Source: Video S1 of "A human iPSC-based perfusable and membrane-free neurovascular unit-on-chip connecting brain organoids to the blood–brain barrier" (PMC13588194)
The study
The authors build a microfluidic chip in which an open-top chamber holding a slice of human brain organoid lies beside a vessel-like channel, separated by a hydrogel-filled barrier instead of a porous membrane. Human iPSC-derived endothelial cells and brain pericytes can be added to the channel and the hydrogel.

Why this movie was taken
It is one of five live recordings of cortical organoid slices cultured on the chip with endothelial cells, pericytes or both. Which combination is shown here is not labelled; from the file order it is probably endothelial cells. The organoid was transduced with an AAV carrying eGFP under the human GFAP promoter, so green marks GFAP-expressing cells (astrocytes). Grey is transmitted light. Single panel, 47 frames over about 90 h (roughly 2 h apart, calculated, not stated). Scale bar 500 µm.

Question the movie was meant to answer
How do the organoid slice and its GFAP-GFP cells behave over time when cultured on the chip beside blood–brain barrier cells?

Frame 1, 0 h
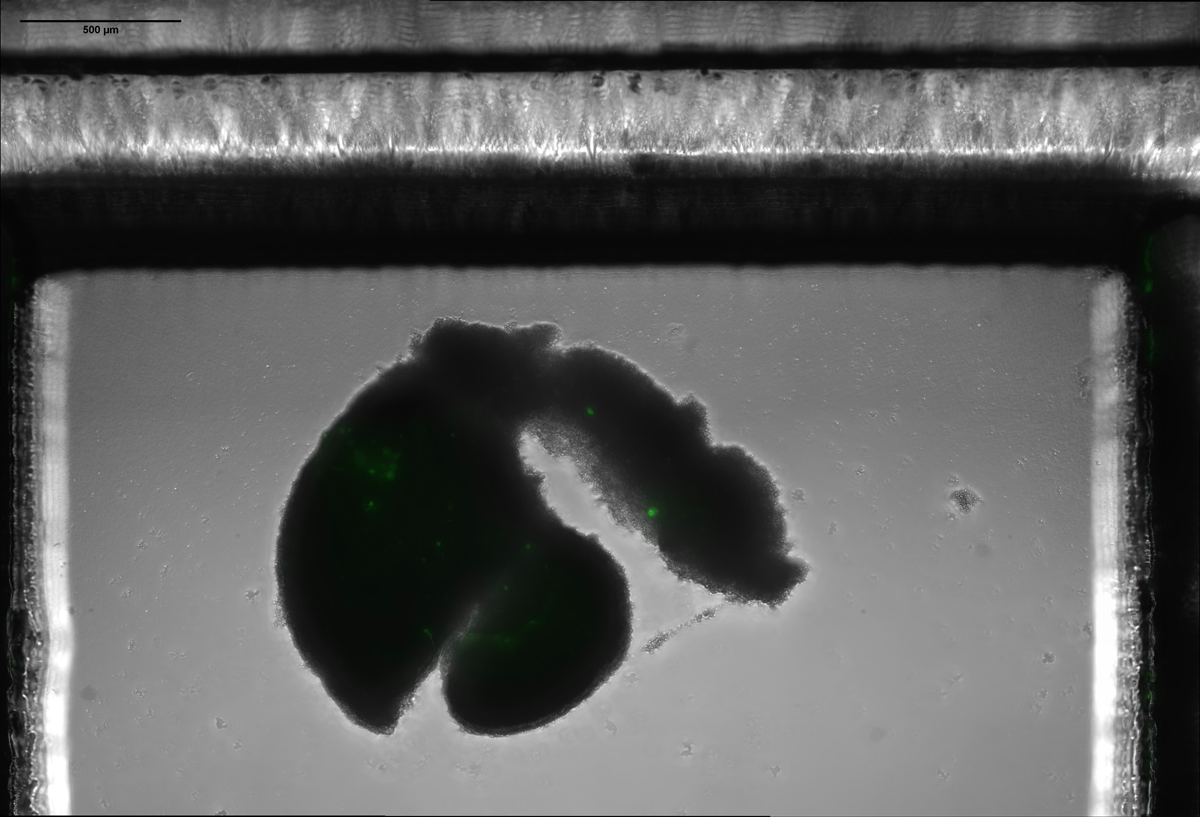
The cortical organoid slice is a piece of developing human brain tissue, in which radial glia-like progenitors typically give rise first to neurons and later to astrocytes. It lies in the open chamber; beyond the chamber's long wall are what are probably the hydrogel barrier and the vessel-like channel. In the brain, endothelial cells seal the vessel with tight junctions, pericytes support them, and astrocytes contact the vessel with endfeet and send signals that help maintain the barrier. With no membrane in the way, soluble factors, and perhaps cells or processes, could pass through the gel. The movie tests whether the tissue survives, spreads and keeps or builds its astroglial population beside barrier cells, probably endothelial ones here.

At the start the slice is compact and folded into lobes joined at one end, thick enough to block most transmitted light. Its margin is sharp, slightly ragged in places, with no outgrowth; the small clumps on the chamber floor are probably cells or fragments shed during slicing. GFAP-eGFP marks only a few scattered cells and one faint cluster in the largest lobe. That could mean few GFAP-expressing cells, or AAV expression that is still building; GFAP can also label radial glia, and dense tissue hides deeper cells.

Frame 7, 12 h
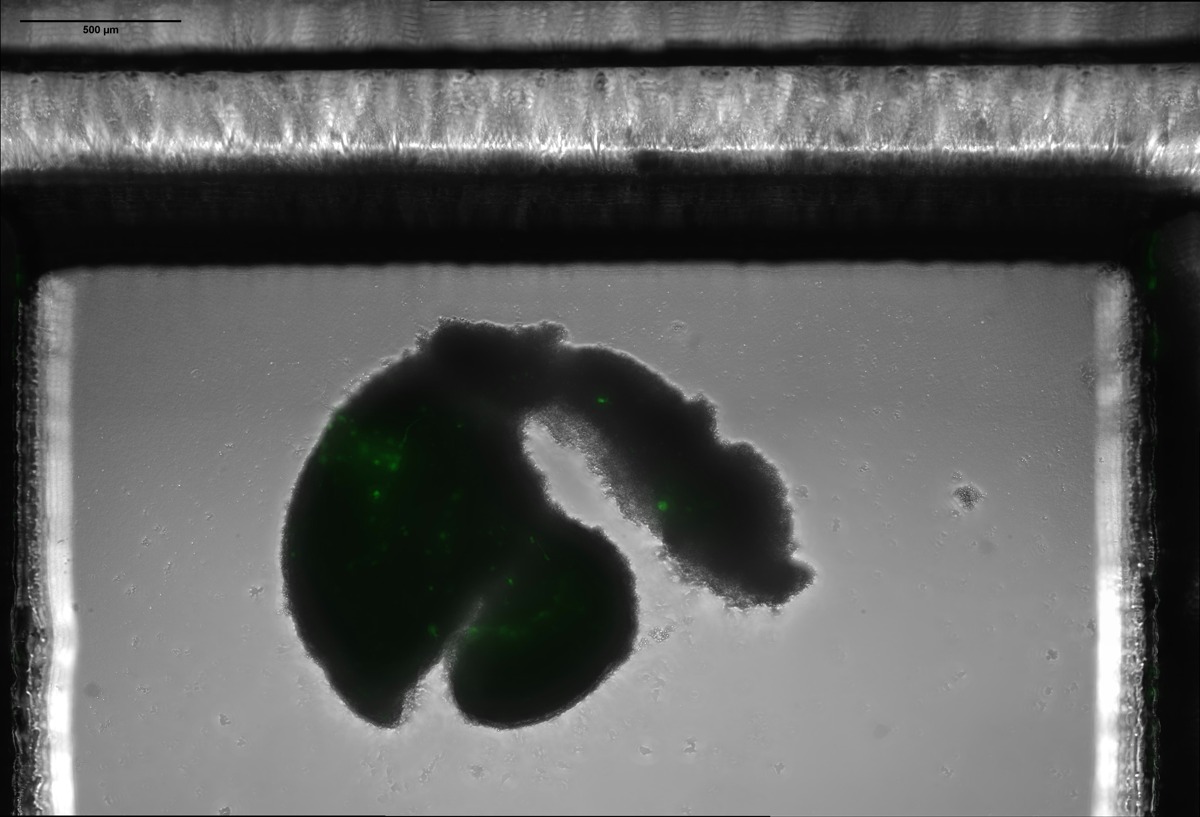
GFP is building up in the GFAP-expressing cells. The cluster in the largest lobe brightens gradually, fainter cells emerge around it and in the rounded lobe, and thin processes become visible by about 6-8 h. The same cells brightening in place suggests mainly rising reporter, as expected if AAV expression was still ramping up, rather than new astrocytes: a 12 h rise is fast for differentiation, though a GFAP increase in response to slicing could add to it. The processes could be newly extended, or already present and only now filled with enough GFP to see.

In the elongated lobe, one initially compact labelled cell stretches out over the second half of the interval, so at least this cell is remodelling its shape. The slice keeps its overall form with little margin outgrowth, although the strand of loose material between the lobes thins and breaks up. Nothing yet shows a directed response toward the vessel side.

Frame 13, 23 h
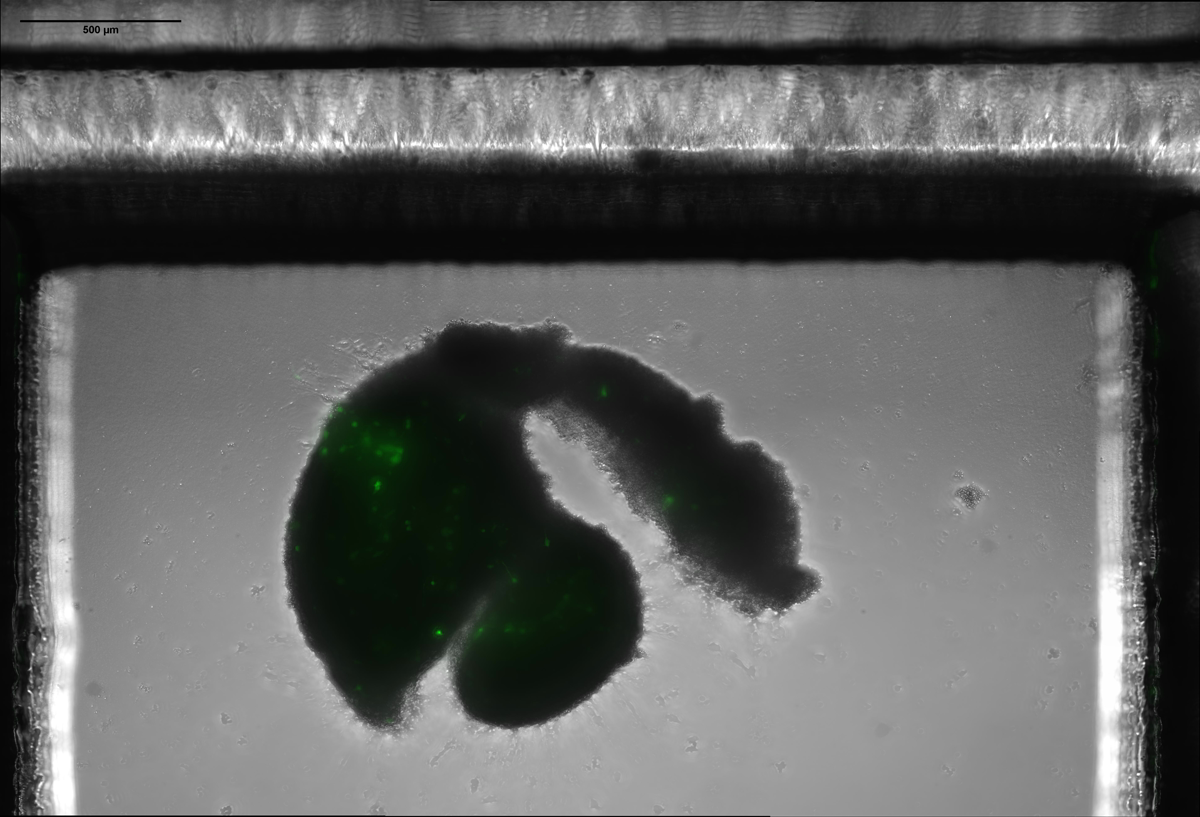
The slice has begun growing out onto the chamber floor. The first fine processes leave the outer shoulder of the largest lobe by about 14 h, and by 18-23 h spindle-shaped cell bodies follow them, so cells are migrating out as well as sending processes. The outgrowth reaches roughly 150 µm by 23 h, and shorter, finer projections appear around the rounded lobe. This rate fits neurites or migrating cells on an adhesive surface, and shows that the cut margin contains living, motile cells. Most of the outgrowth has no clear GFP, so it could be neurites, untransduced glia or progenitors. Its outermost part, however, carries a faint GFAP-eGFP spot from about 20-22 h, so at least one GFAP-expressing cell or process is probably among the leaders. Because projections also leave the side facing away from the vessel, attraction by barrier cells is not established; local adhesion or tissue composition could explain the stronger shoulder.

GFP keeps rising in the shoulder cluster and in a cell beside the cleft, mostly in place, which still favours accumulating reporter over new astrocytes. Not every cell follows: the lower labelled cell of the elongated lobe has dimmed to about half its early brightness, perhaps by moving out of focus. The upper labelled cell there rounds up and extends again, so its earlier stretching was not a lasting shape change.

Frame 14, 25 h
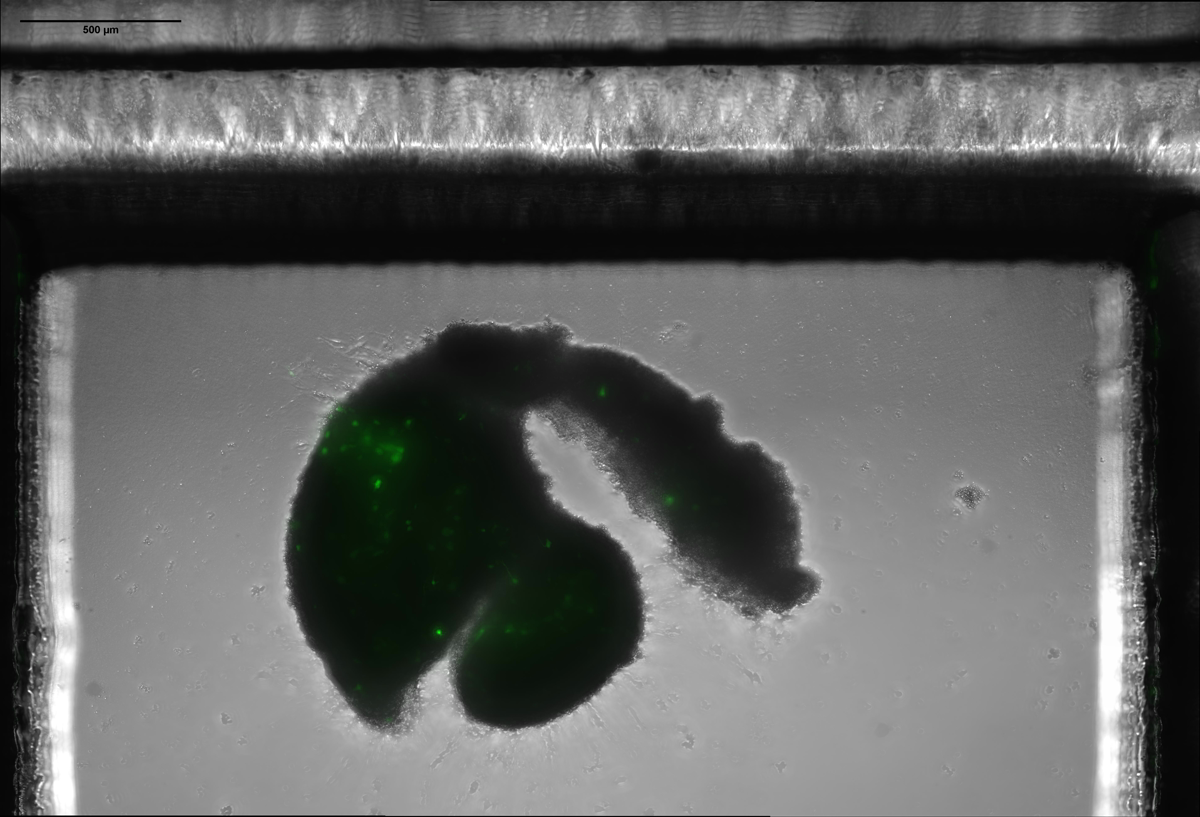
The slice continues the slow outgrowth it had already begun, with no new behaviour in these 2 h. At the outer shoulder of the largest lobe, spindle-shaped cell bodies lie among the processes close to the tissue, so cells are following the processes out, though 2 h intervals make it hard to link each one between frames. The fine projections around the rounded lobe also persist, so the outgrowth still shows no preference for the vessel side.

The faint GFAP-eGFP spot at the outer end of the shoulder outgrowth persists and lies about 20 µm farther from the tissue, which fits a GFAP-expressing cell or process tip moving outward. Within the tissue, the labelled cells keep their places in the shoulder cluster, beside the cleft and in the elongated lobe, at nearly the same brightness. They are not migrating noticeably on this timescale, and any further reporter build-up is too slow to see over one interval.

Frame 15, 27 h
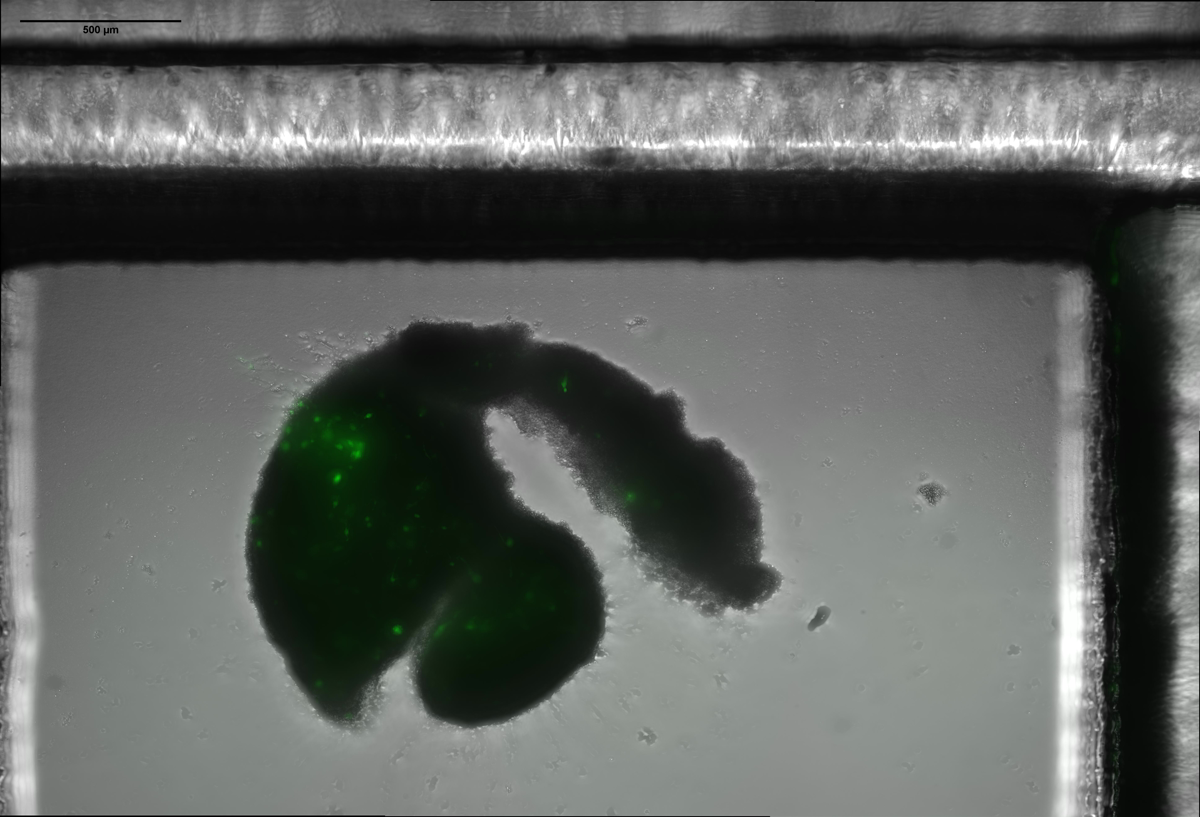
The slice stays attached and keeps its form. Tissue and chamber walls shift together, so this is the chip moving rather than tissue migration; the study's other recordings jump in the same way at the same time point, which makes a medium change likely. A compact fragment about 80 µm long now lies just off the tip of the elongated lobe. The tip itself looks intact, so the fragment probably drifted in rather than broke off there.

The outer-shoulder outgrowth survives this disturbance and reaches about as far as before, which suggests its processes are anchored to the floor. The GFP spot at its outer end is still there, now roughly 190 µm from the tissue and slightly drawn out. Its survival, despite a raised fluorescence background in the chamber, supports a GFAP-expressing cell, perhaps an astrocyte or radial glial cell, rather than a stray particle.

The upper labelled cell in the elongated lobe is stretched again, consistent with its repeated rounding and extending. The shoulder cluster and the cleft cell hold their places within the tissue.

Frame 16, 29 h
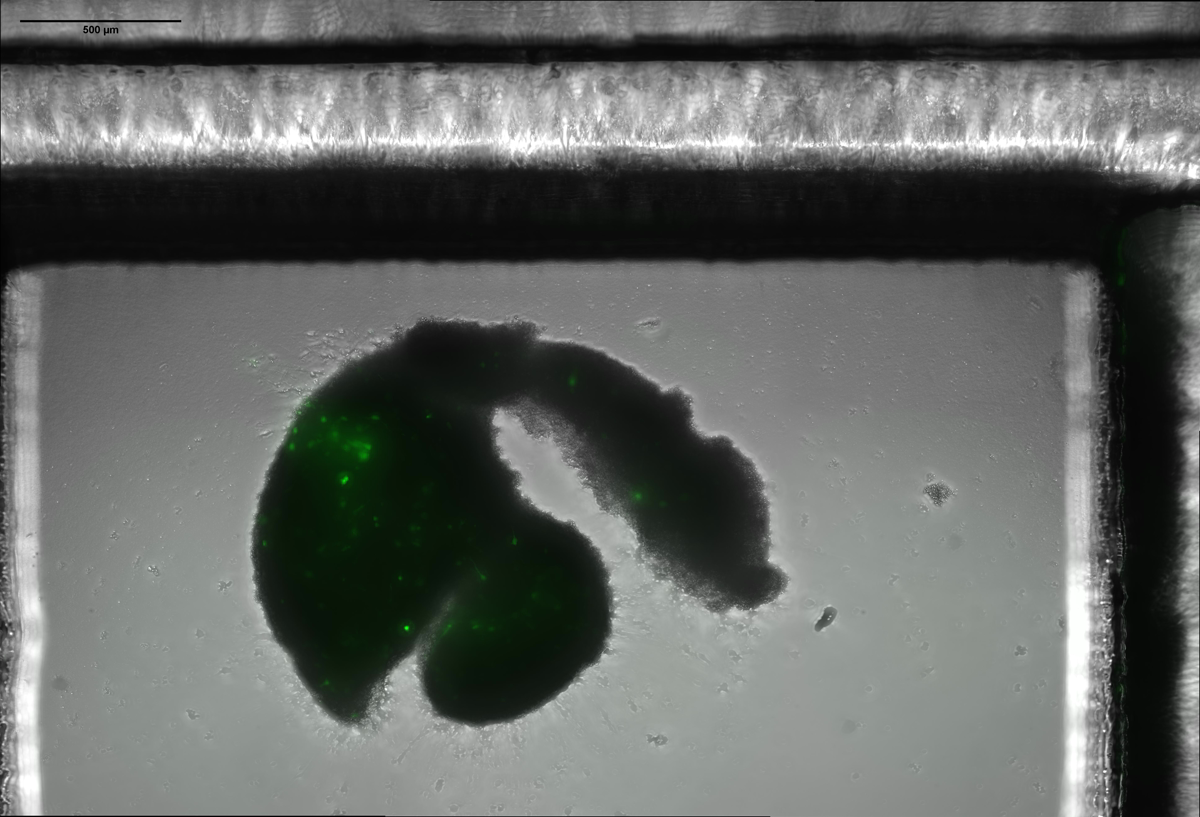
The slice holds its form and stays attached, and the living margin continues its slow outgrowth. The whole chip has shifted again by about 20 µm. Once that is discounted, the fragment off the elongated lobe's tip has kept its place, so it has probably settled on the floor or begun to adhere.

The fine projections around the rounded lobe look slightly clearer, consistent with gradual neurite or glial process extension, though a small focus change could also reveal them. The GFP spot at the outer end of the shoulder outgrowth is a little weaker than at 27 h but about 20 µm farther out. Since about 22 h it has advanced from roughly 155 to 210 µm from the tissue, near 7 µm per hour, so a GFAP-expressing cell migrating out, or a labelled process extending, is the likeliest reading.

In the elongated lobe, the upper labelled cell looks more compact again, fitting its repeated shape changes. The shoulder cluster and cleft cell stay in place, showing no directed migration toward the vessel side.

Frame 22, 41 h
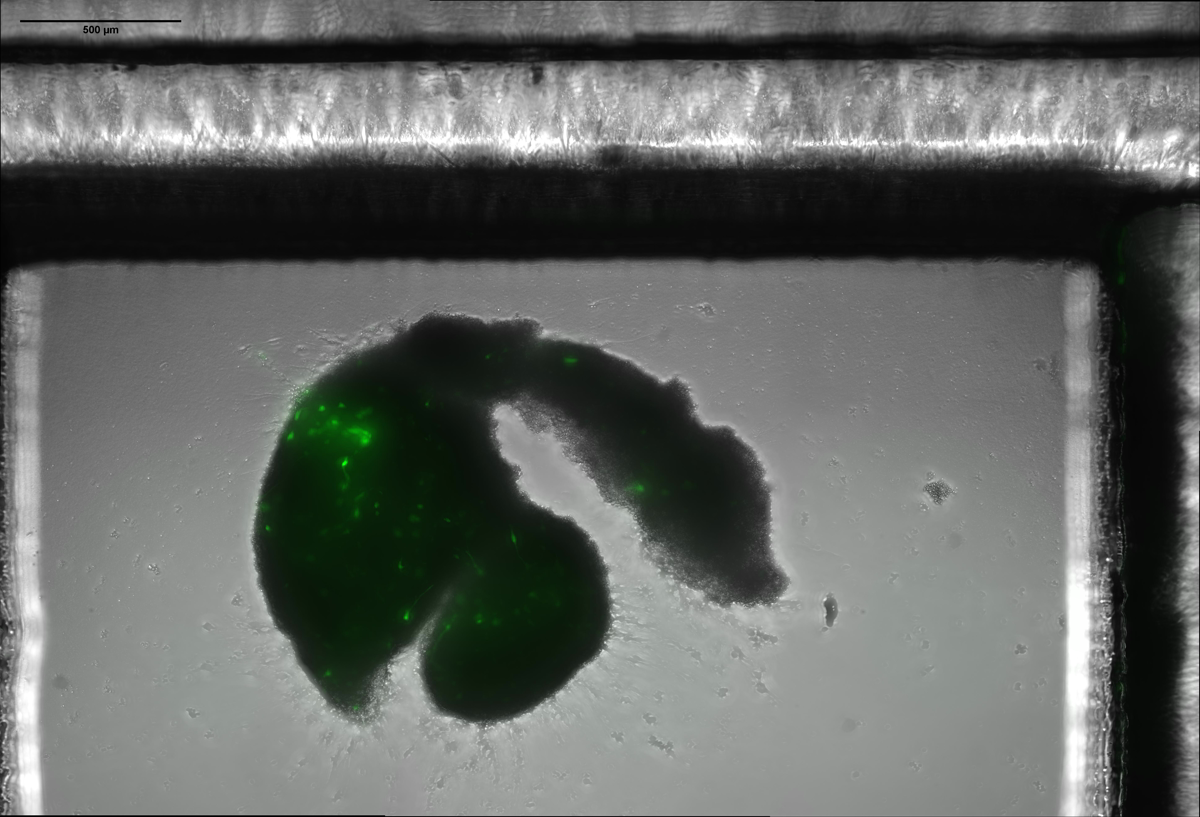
The GFAP-expressing cells are becoming brighter and more elaborate. The shoulder cluster brightens and more cells emerge in place, still favouring reporter build-up. Below it, a bright cell shows a thin trailing process from about 33-35 h, and a cell where the rounded lobe joins the largest lobe becomes spindle-shaped over the same period. These could be newly extended glial processes or existing ones filling with GFP. The cleft cell goes from compact to elongated only near the end, a true shape change.

The upper labelled cell in the elongated lobe keeps changing shape but also advances roughly 50 µm toward the outer margin, beyond the small tissue shift, so it is probably migrating. One cell does not establish attraction to the vessel.

Outgrowth lengthens and thickens around the rounded lobe, still on sides away from the vessel. The faint GFP in the shoulder outgrowth persists, strengthening the case for a glial contribution. The elongated lobe's knobbed tip becomes smoother, probably by local tissue remodelling. The nearby fragment turns and shifts slightly, so it was not firmly attached.

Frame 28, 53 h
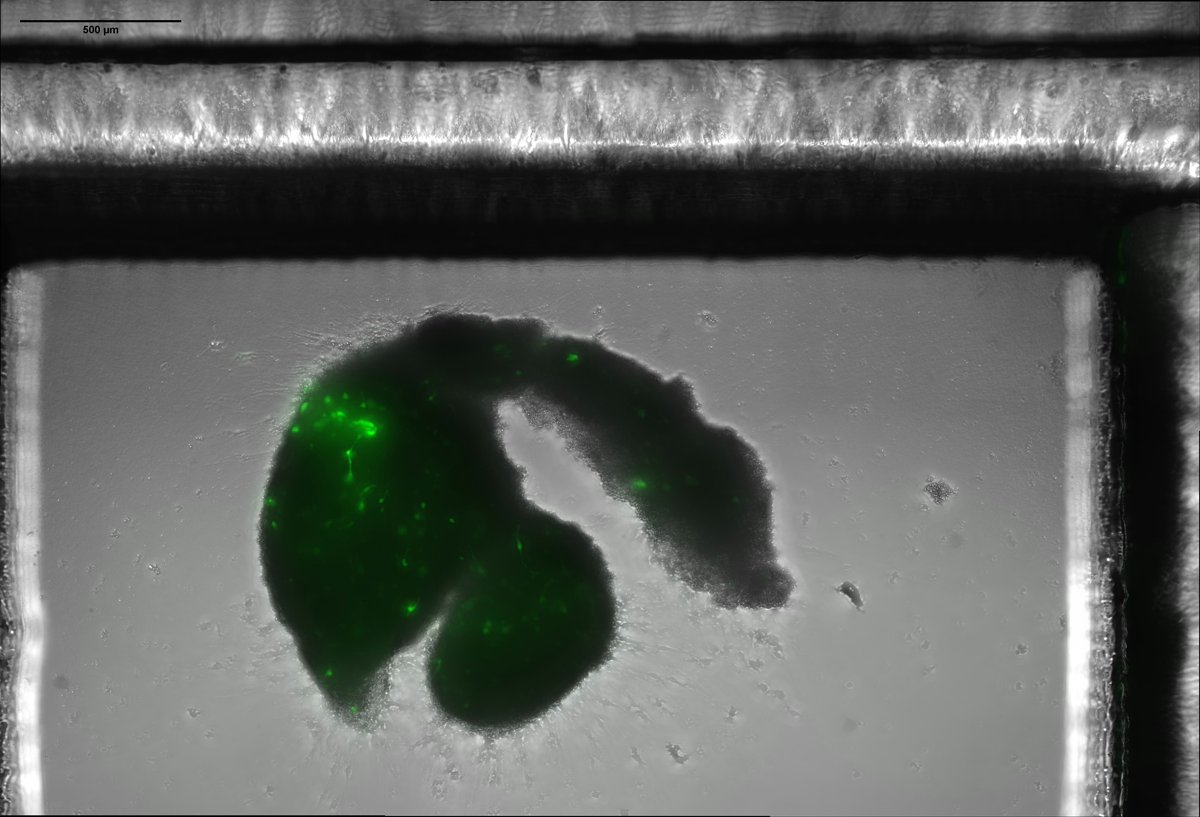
A GFAP-expressing cell just below the shoulder cluster becomes more elaborate. From about 45-47 h a thin process links it to the cluster and another runs from its opposite side to a labelled spot deeper in the lobe; the deeper one persists to 53 h. Such long, thin processes suit radial glia-like cells or immature astrocytes; extension and gradual GFP filling both remain possible, and true contact cannot be judged here. More faint cells appear in the lobe, mostly in place.

Other labelled cells change shape or move. The lower cell in the elongated lobe sends out a process that makes it about 90 µm long at 47 h, then withdraws it by about 51 h. The cleft cell stretches from about 43 h and is compact again by 53 h, so its elongation too was reversible. On the opposite wall of the cleft, a spindle-shaped labelled cell slides along the rounded lobe's edge toward the open end of the cleft, about 100 µm in these 12 h, so it is migrating. The upper cell in the elongated lobe stays near its new position. At the shoulder, the GFP spot moves about 40 µm farther out, with an unlabelled cell ahead of it.

Outgrowth thickens around the rounded lobe, still without a vessel-side preference, while the lobes shift slightly relative to each other. The elongated lobe's tip forms a knob again, so its earlier smoothing was temporary. The loose fragment turns and drifts farther away.

